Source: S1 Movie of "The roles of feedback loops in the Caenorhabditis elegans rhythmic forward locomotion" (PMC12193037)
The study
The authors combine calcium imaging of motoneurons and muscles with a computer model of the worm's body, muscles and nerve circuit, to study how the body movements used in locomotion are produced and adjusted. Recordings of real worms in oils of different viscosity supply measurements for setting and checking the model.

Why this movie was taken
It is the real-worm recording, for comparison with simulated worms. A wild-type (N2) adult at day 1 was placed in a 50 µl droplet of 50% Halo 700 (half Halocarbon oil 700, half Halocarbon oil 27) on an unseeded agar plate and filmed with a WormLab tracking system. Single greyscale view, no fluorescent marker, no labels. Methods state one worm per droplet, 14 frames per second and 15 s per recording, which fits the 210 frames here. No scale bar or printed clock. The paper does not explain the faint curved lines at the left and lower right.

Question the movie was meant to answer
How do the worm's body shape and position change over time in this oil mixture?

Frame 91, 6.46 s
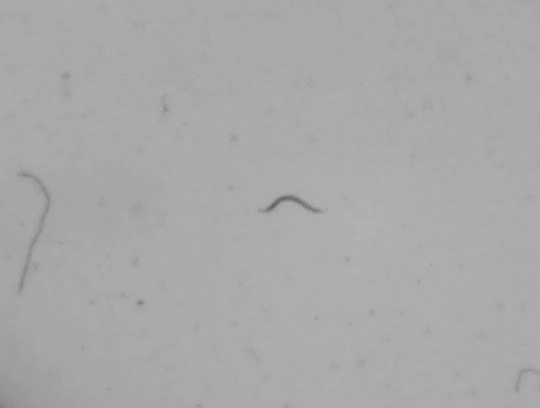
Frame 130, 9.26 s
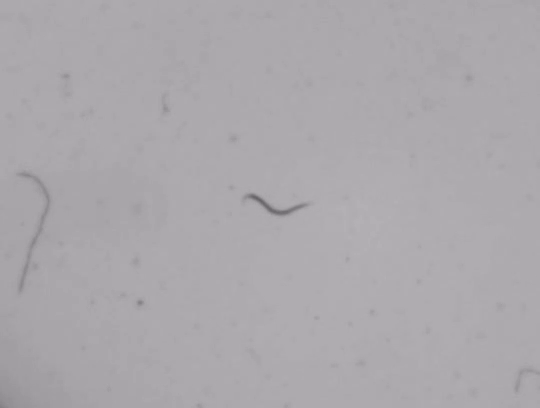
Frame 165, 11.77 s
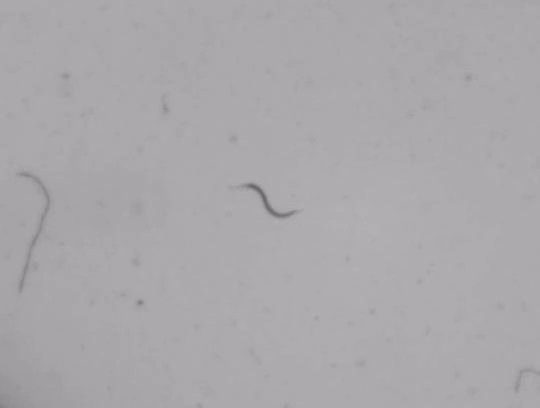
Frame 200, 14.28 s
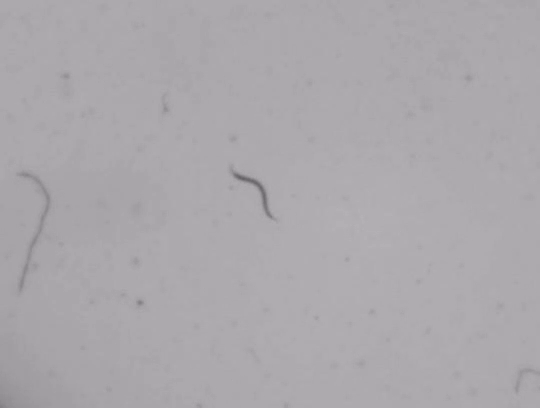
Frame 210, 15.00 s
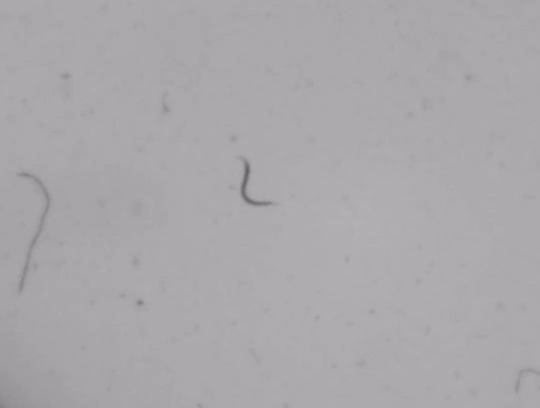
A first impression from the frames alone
Gradual turn made by a bias between sides at midbody and behind, while the head keeps swinging both ways. Seen: from about 8.5 s one side's bend fades behind midbody (8.54-8.97, 9.83, 11.12 s) while the opposite bend stays deep. Later the favoured bend mainly lasts longer (13.71, 15.00 s). The axis rotates by roughly 45-50 degrees toward the favoured bend's concave side, with no reversal or omega turn. Known: steering is often attributed to head and neck bias. Inference: unequal dorsal-ventral drive or stretch coupling in the body motoneurons may steer too. Because the bias first appears as lost depth and later as unequal duration, two control modes are possible. Roll or bending out of the focal plane could hide curvature on one side.

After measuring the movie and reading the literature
Gentle turn adds to an existing rear-body bias
One worm swimming in oil turned gently as its bends behind the neck leaned further to one side, but the rear of the body already leaned that way while it swam straight, and one recording cannot show whether the head also leaned.

What cannot be settled comes first. This is one worm making one turn, with no other real-worm movie, no side view and no neural signal. I could not establish whether the head is biased too: the shift in the front 40% is positive in three midline tracings but never significant, and at the head tip it changes threefold with the threshold.

The turn itself is real. The worm holds its line for about 8 s, then its axis swings 48-50 degrees toward the favoured side without reversing or coiling. Bending between 40 and 80% of the body became more one-sided: positive in 5 of 5 turning cycles, above every straight cycle in 3 of 5, with a similar shift in all three tracings. The fading is real too. Two successive bends to the weak side almost vanished by 55-70% of the body, while the favoured bends kept most of their strength. Body length in the picture does not shrink, which argues against bending out of view, although roll is not excluded.

Two parts of the first reading fail. The rear bias did not begin at 8.5 s: it is present in 9 of 9 straight cycles, with a small opposite lean at 20-40% of the body. A rear bias alone is therefore not a turn signal. And there is no change from a depth mode to a duration mode: the most unequal durations come early, with the fading.

Whether the body steers alone is open. In its favour, the front leaned little in the first turning cycle while midbody leaned strongly. Against it, front and rear shifts do not differ detectably. In a drag calculation on the first tracing, removing either the front or the rear shift cuts the turn by about 40%, and removing both nearly abolishes it. That calculation under-predicts the full turn at the best-fitting drag ratio and inherits the uncertain head trace, so it shows that the rear contributes, not that the head does.

The simplest account is a shallow turn added to a standing rear bias, together with slowing and a brief fall in rear bending amplitude. A plain offset does not fully explain the durations. Causes in motoneurons are untested.

The source paper uses the movie as a forward-swimming reference; I found no report of the turn in the text read or the five main figures. Midbody curvature offsets in gradual turns are known (PMC2276863), as are turning postures added to slowed undulation (PMC4880447). Only the standing bias and one-sided fading remain, in one animal.

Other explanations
1. Body-only steering, head unbiased (about 15%). For: body shift significant, front not; in the first turning cycle the front mean was about zero (-0.2 to 0.0 at 3-40%) while 40-60% was +1.0 to +1.1; a large weak-side head bend shrank from -49 to -3. Against: rear and front shifts do not differ detectably (CI spans zero); rear bias existed in 9 of 9 straight cycles without a turn.
2. Head-led bend copied backwards (about 5%). For: the first large favoured head half-cycle starts at f117, before its body counterparts. Against: weak-side head bends do not arrive intact; front shift is not robust.
3. Roll or out-of-plane bending (about 4%). Against: projected length rises slightly, 73.5-77.8 before and 77-79 after; darkness along the body steady. Roll without shortening cannot be excluded in one view.
4. Tracing artefact (about 1% for the rear; real for the head). Rear shift survives 3 tracings; the 3-20% shift changes threefold with threshold.

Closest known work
PMC4880447 (opened), nearest: posture is a linear sum of an undulation mode and a turning mode; shallow turns are transients of the turning mode, and turning goes with lower undulation amplitude and frequency. Same: added bend during forward motion, lower frequency, brief fall in rear amplitude. Differs: crawling populations on agar; its turning mode has head in antiphase with tail and in phase with midbody; no standing rear bias in the passages read.
PMC2276863 (opened): third eigenworm is nearly constant curvature over the middle half of the body; large values go with gradual turns. Same: midbody offset with gradual turns, so body participation is known. Differs: agar.
PMC5030097 (opened): body wave plus head-curvature pulse; baseline shift in the third mode biases orientation. Differs: escape and deep turns.
PMC3391229 (opened): wave made in the head and copied back; shallow turns as jumps in amplitude, wavelength or phase. Differs: no one-sided fading. It cites Kim et al. 2011, not opened.
PMC7819614 (opened): neck motoneurons set steering in a model.
Left as possibly new: only the rear bias without a turn and the one-sided fading, in one worm.

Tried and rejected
Bias starting at 8.5 s (present in 9 of 9 earlier cycles). Depth-then-duration switch. Foreshortening (length does not fall). Pure sinusoid plus offset (duty under-predicted). My own first claim that the head shares the shift: dropped to 'cannot tell' after two further tracings. Simulations as controls: illustrations only. Dorsal or ventral side: not readable.

